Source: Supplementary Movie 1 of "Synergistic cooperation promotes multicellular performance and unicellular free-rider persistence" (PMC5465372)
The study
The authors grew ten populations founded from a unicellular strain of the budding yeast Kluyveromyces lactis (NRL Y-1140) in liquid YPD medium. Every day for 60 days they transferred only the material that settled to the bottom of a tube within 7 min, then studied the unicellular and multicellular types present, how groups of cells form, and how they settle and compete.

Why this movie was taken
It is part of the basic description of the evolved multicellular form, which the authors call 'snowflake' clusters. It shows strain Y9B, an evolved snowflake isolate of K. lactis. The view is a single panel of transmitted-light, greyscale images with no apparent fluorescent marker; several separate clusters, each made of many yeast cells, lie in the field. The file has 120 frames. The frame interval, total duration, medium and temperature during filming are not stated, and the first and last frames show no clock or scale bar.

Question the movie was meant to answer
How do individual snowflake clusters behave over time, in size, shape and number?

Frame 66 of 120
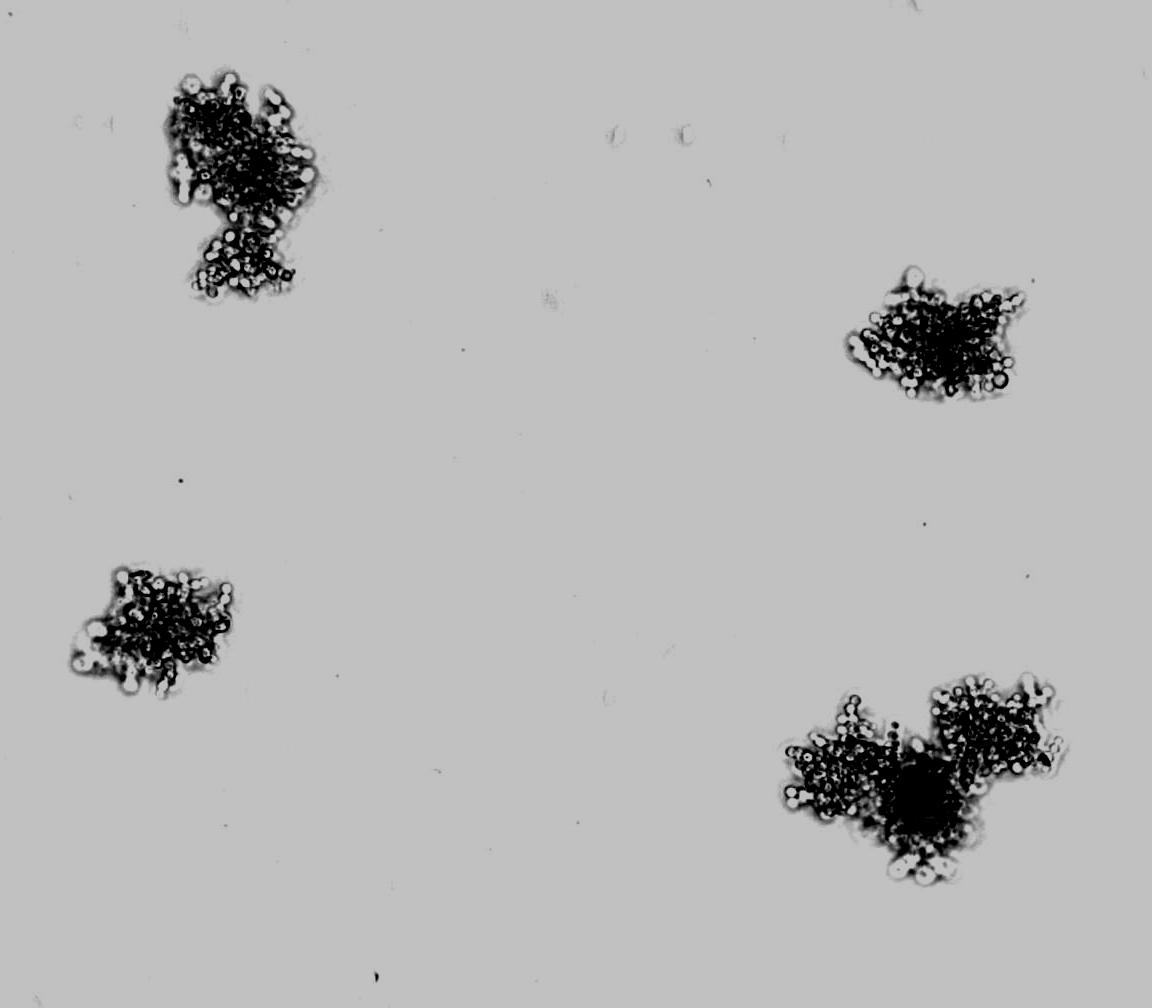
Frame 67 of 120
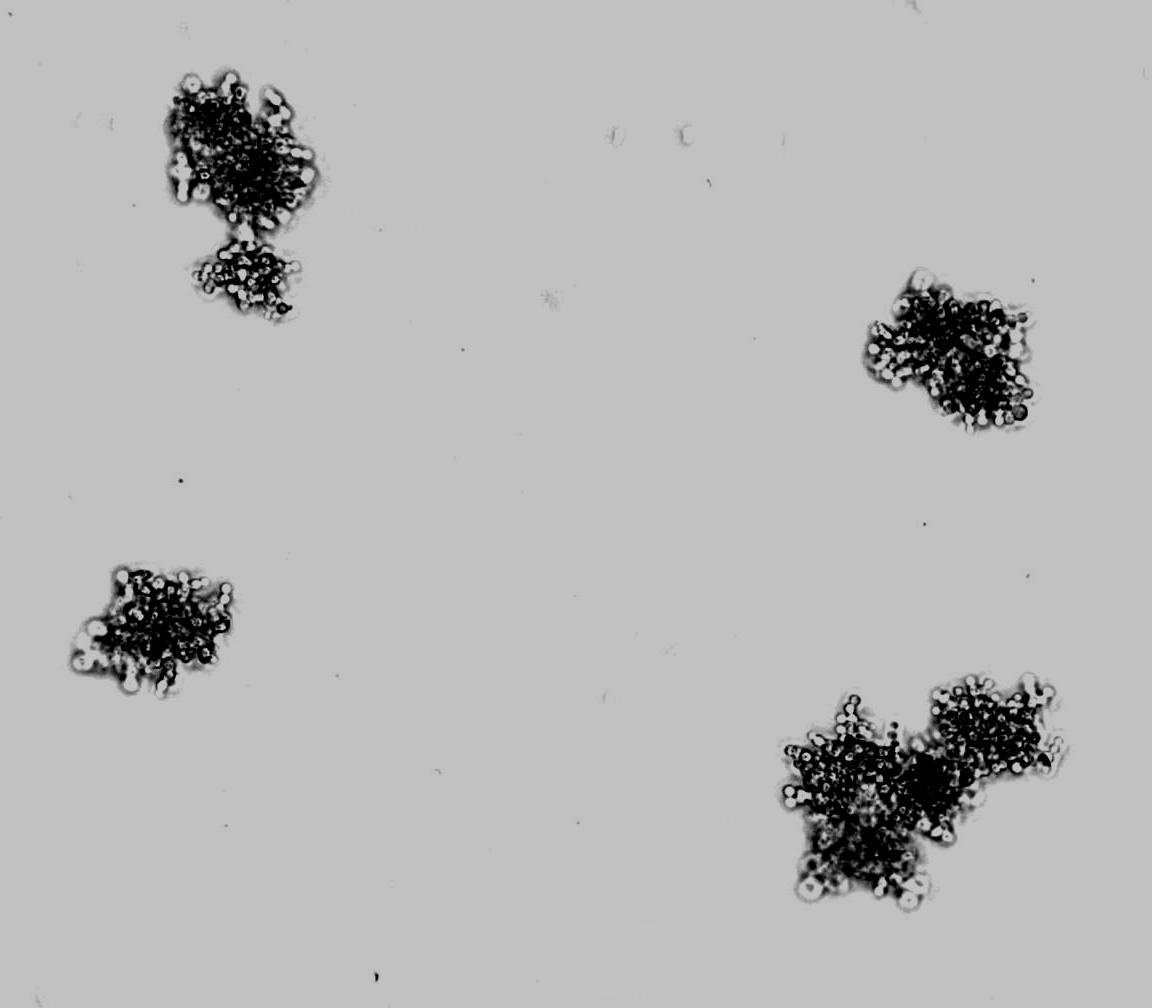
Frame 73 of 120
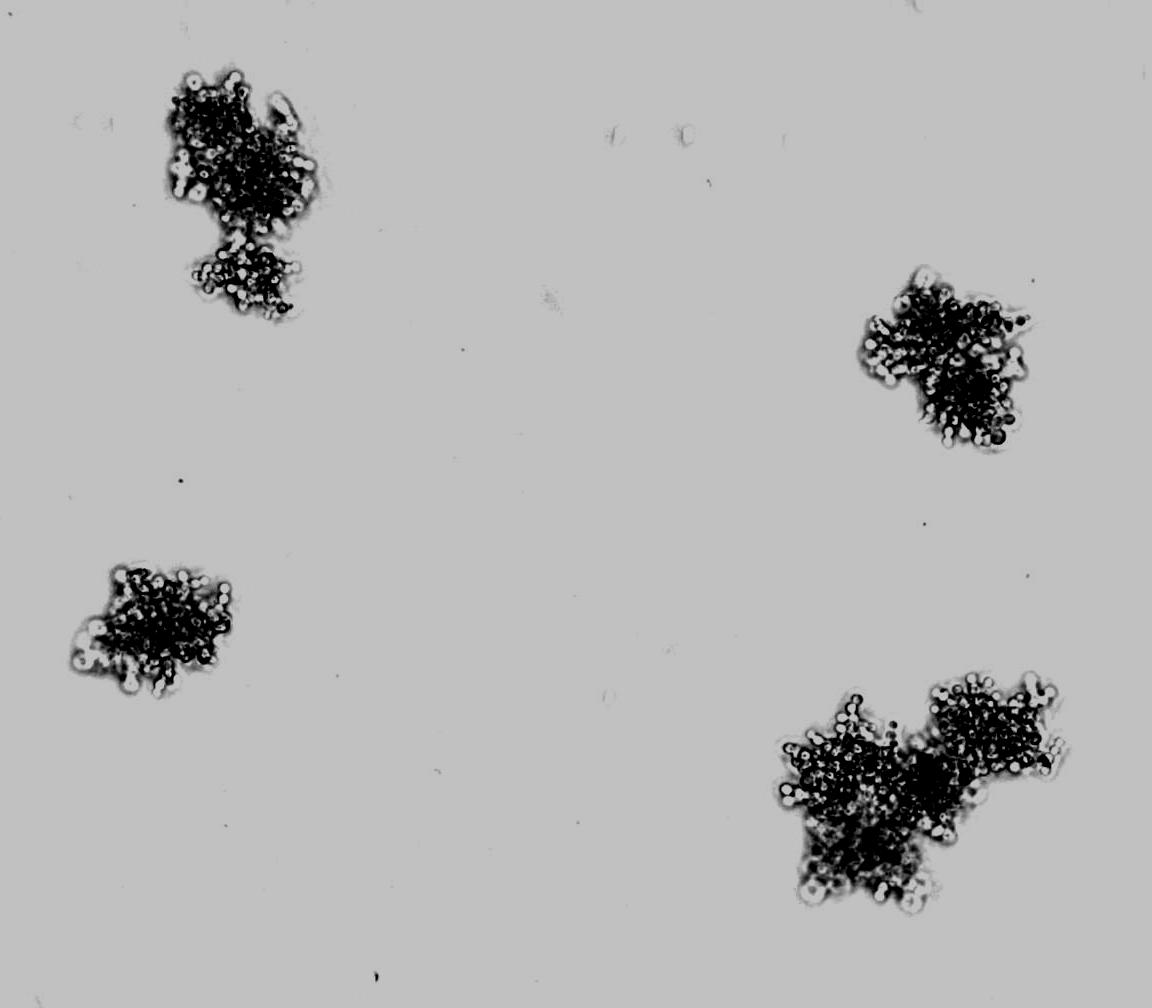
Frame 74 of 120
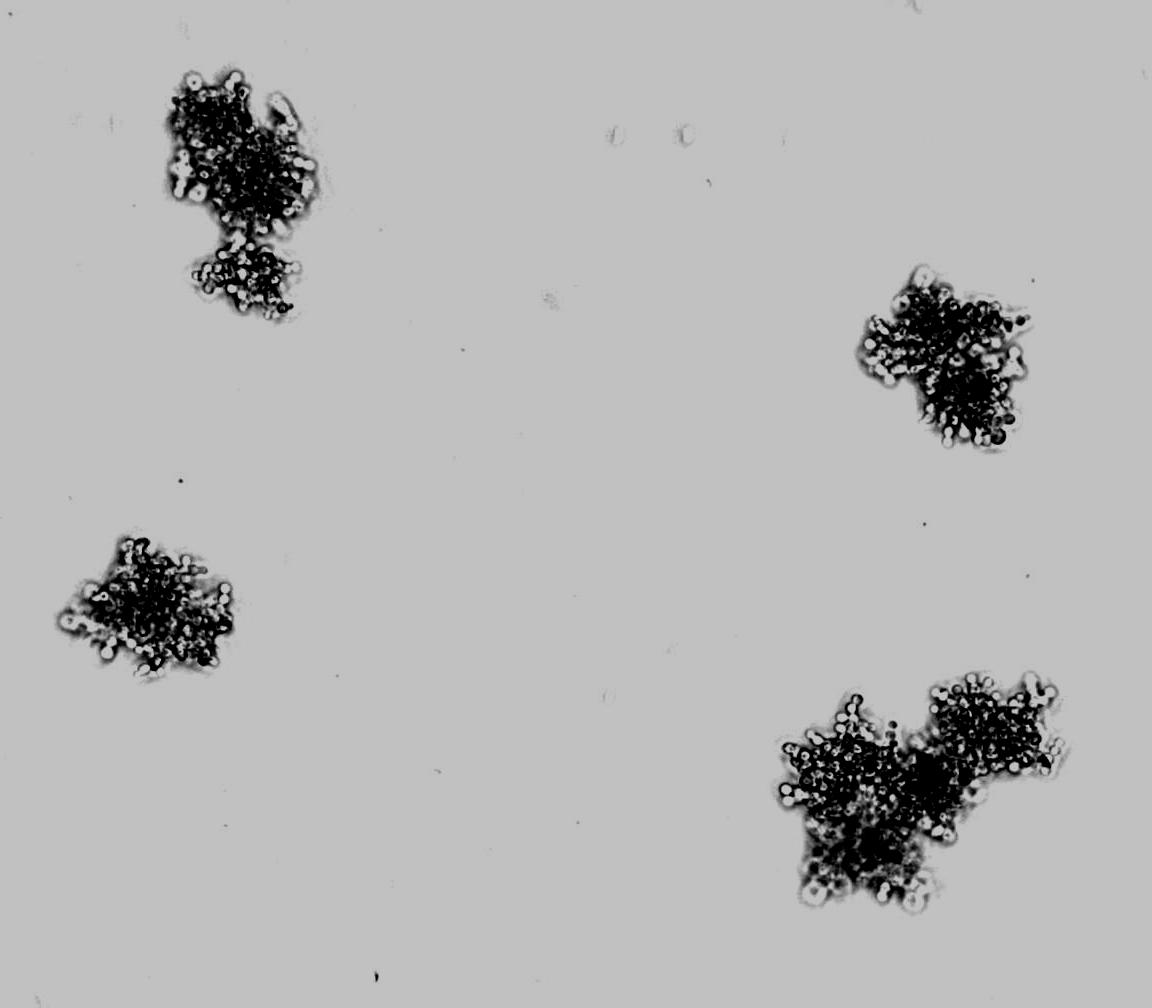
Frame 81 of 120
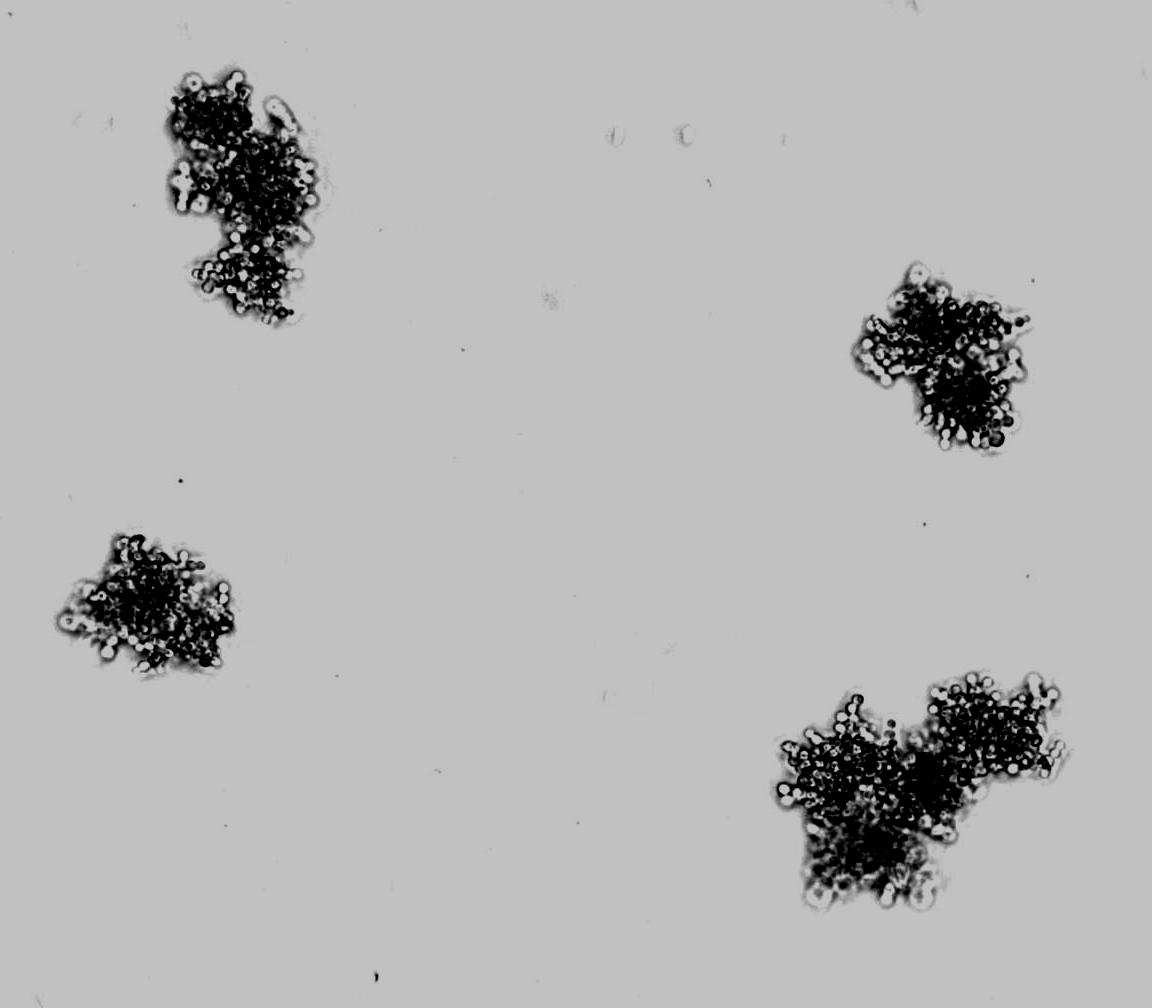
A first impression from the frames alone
Out-of-focus branches may mark where a cluster unfolds next. Seen: the largest cluster's lower lobe is blurred from 67 to 81, then drops into focus and separates along a cleft at 82. A blurred arm stands beside the upper-left cluster's top lobe for about 50 frames, and a new group appears on that side at 114. The upper-right lobe has a ragged, poorly focused edge before it rolls at about 100 and 107. The earlier notes found that outline creep gave no warning, but height may. Inference: branches propped out of plane store elastic or gravitational load and fall when a support fails. The pattern was picked after the event from three cases, and some blurred regions may never collapse.

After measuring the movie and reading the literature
Blur does not reliably forecast where clusters unfold
In four growing snowflake-yeast clusters one blurred lobe did drop into focus as it split away, but over eight sudden movements blurred edges were not detectably more likely than sharp ones to be where the cluster moved next.

The mechanism could not be tested: branch height, load and failing supports need z-stacks, and this is one film of four clusters. What can be tested is whether blur forecasts movement. It did not detectably do so.

Snowflake clusters grow as branching trees of attached cells. In this film they rearrange in sudden jumps: a lobe swings out, rolls or splits away between one frame and the next. The first reader proposed that out-of-focus branches show where the next jump will come, from three cases.

One case is clearly real. In the largest cluster the lower lobe is blurred from frame 67 to 81 while neighbouring lobes stay sharper; at 82 it comes into focus and stands apart (focus index -0.47 to -0.28). The second is partly real: a blurred arm on the upper-left cluster vanishes at 114 as a sharp group appears on that side, but its cells cannot be traced. The third fails: the upper-right lower lobe is about as sharp as the film's typical cluster material.

Across eight large jumps, rim blur did not match where the outline advanced (clearly positive in 2 of 8; mean correlation -0.05, p 0.64) or changed in any direction (+0.07, p 0.28). The same test found a modest planted signal. Over all transitions the blurriest rim advanced 1.5 times as often as the rest, but rotating focus around the rim gave as much by chance (p 0.45), and the clusters disagreed. Blurred rim patches ended at 4 of 16 jumps they met, sharp ones of equal total area at 4 of 17. One jump, at 66-67, created the blurred lobe that later fell.

Some measurements lean the other way. Local change favoured blurred rims at 66 and 81 in the largest cluster and at 73 in the lower-left one; the largest cluster's risk ratio was 2.3 (p 0.13); and very blurred patches ended at 7 of 12 jumps, with no sharp control at that cut-off. A weak effect, or one confined to thick clusters or extreme blur, is not excluded.

The best explanation is ordinary: a three-dimensional cluster seen in one plane always has parts out of focus, and jumps shuffle them. That blur means height is inference.

The source paper reports growth and fracture in this film; the passages and figures opened (1, 4, 6) say nothing about focus. The nearest opened work attributes fracture to tight local packing (PMC8860445). The other movies show settling and cannot test the claim.

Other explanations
1. Propped branches store elastic or gravitational load and fall when a support fails (the reader's inference). For: 1 of 3 named cases seen (LR 67-82), possibly a second (UL arm, 114). Against: no excess over the rotation null; equal fate of blurred and sharp rim patches. Load and support are untested. As a general rule 0.1; as an account of 81->82 alone 0.4.

2. Blur predicts only in the largest cluster or only when extreme. For: LR risk ratio 2.3, tile AUC 0.70 and 0.58 at 66 and 81; 7 of 12 very blurred patches end at jumps. Against: p 0.13 within LR; tile AUC 0.16 at LR 38; no sharp control at the strict cut-off, and jumps disturb all patches. 0.15.

3. Focus drift or display artefact. Against: neighbouring lobes stay steady. The black-clipped centres make focus values there unreliable; rim and low-saturation tests were used to limit this. 0.05 for the two named blurred regions.

4. Gravity against growth pressure as the driver of 81->82: cannot be separated here.

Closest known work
Nearest: PMC8860445 (opened at passages): weakest-link model of snowflake fracture; bonds break where cells are tightly confined, otherwise branches bend; brightfield images mark a fracture point. Same: where and when clusters break. Differs: packing, not out-of-plane height.
PMC5465372 (source, opened): same movie, reports growth and fracture.
PMC4309424 (opened at passages): tension rises as S. cerevisiae snowflakes grow; scission releases a propagule.
PMC4168977 (opened at passages): geometry of link severance; larger branches may strain their links more; model only.
PMC11524534 (opened at passages): non-entangling snowflakes split when stress breaks bonds.
No paper found in 7 searches used focus or branch height as a forecast. What is left as new is one anecdote (81->82), not a rule.

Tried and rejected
A first run of the eight-event tests indexed events one frame late; discarded and redone in a check. Its quintile rates use all transitions and stand. Unregistered tile change was uninformative where the whole cluster shifted (LR at 38, 100% changed). Registered tile matching favours blurred tiles as 'unmoved', so its low mean AUC is not read as an inverse effect. The raw 1.5-fold excess in blurred rims was rejected because rotating focus around the rim gives the same ratio. Citing 3 of 32 patches ending at jumps as evidence by itself was dropped: jumps are rare, so the sharp-patch comparison was run instead; it shows no difference at the main cut-off and was not run at stricter ones.

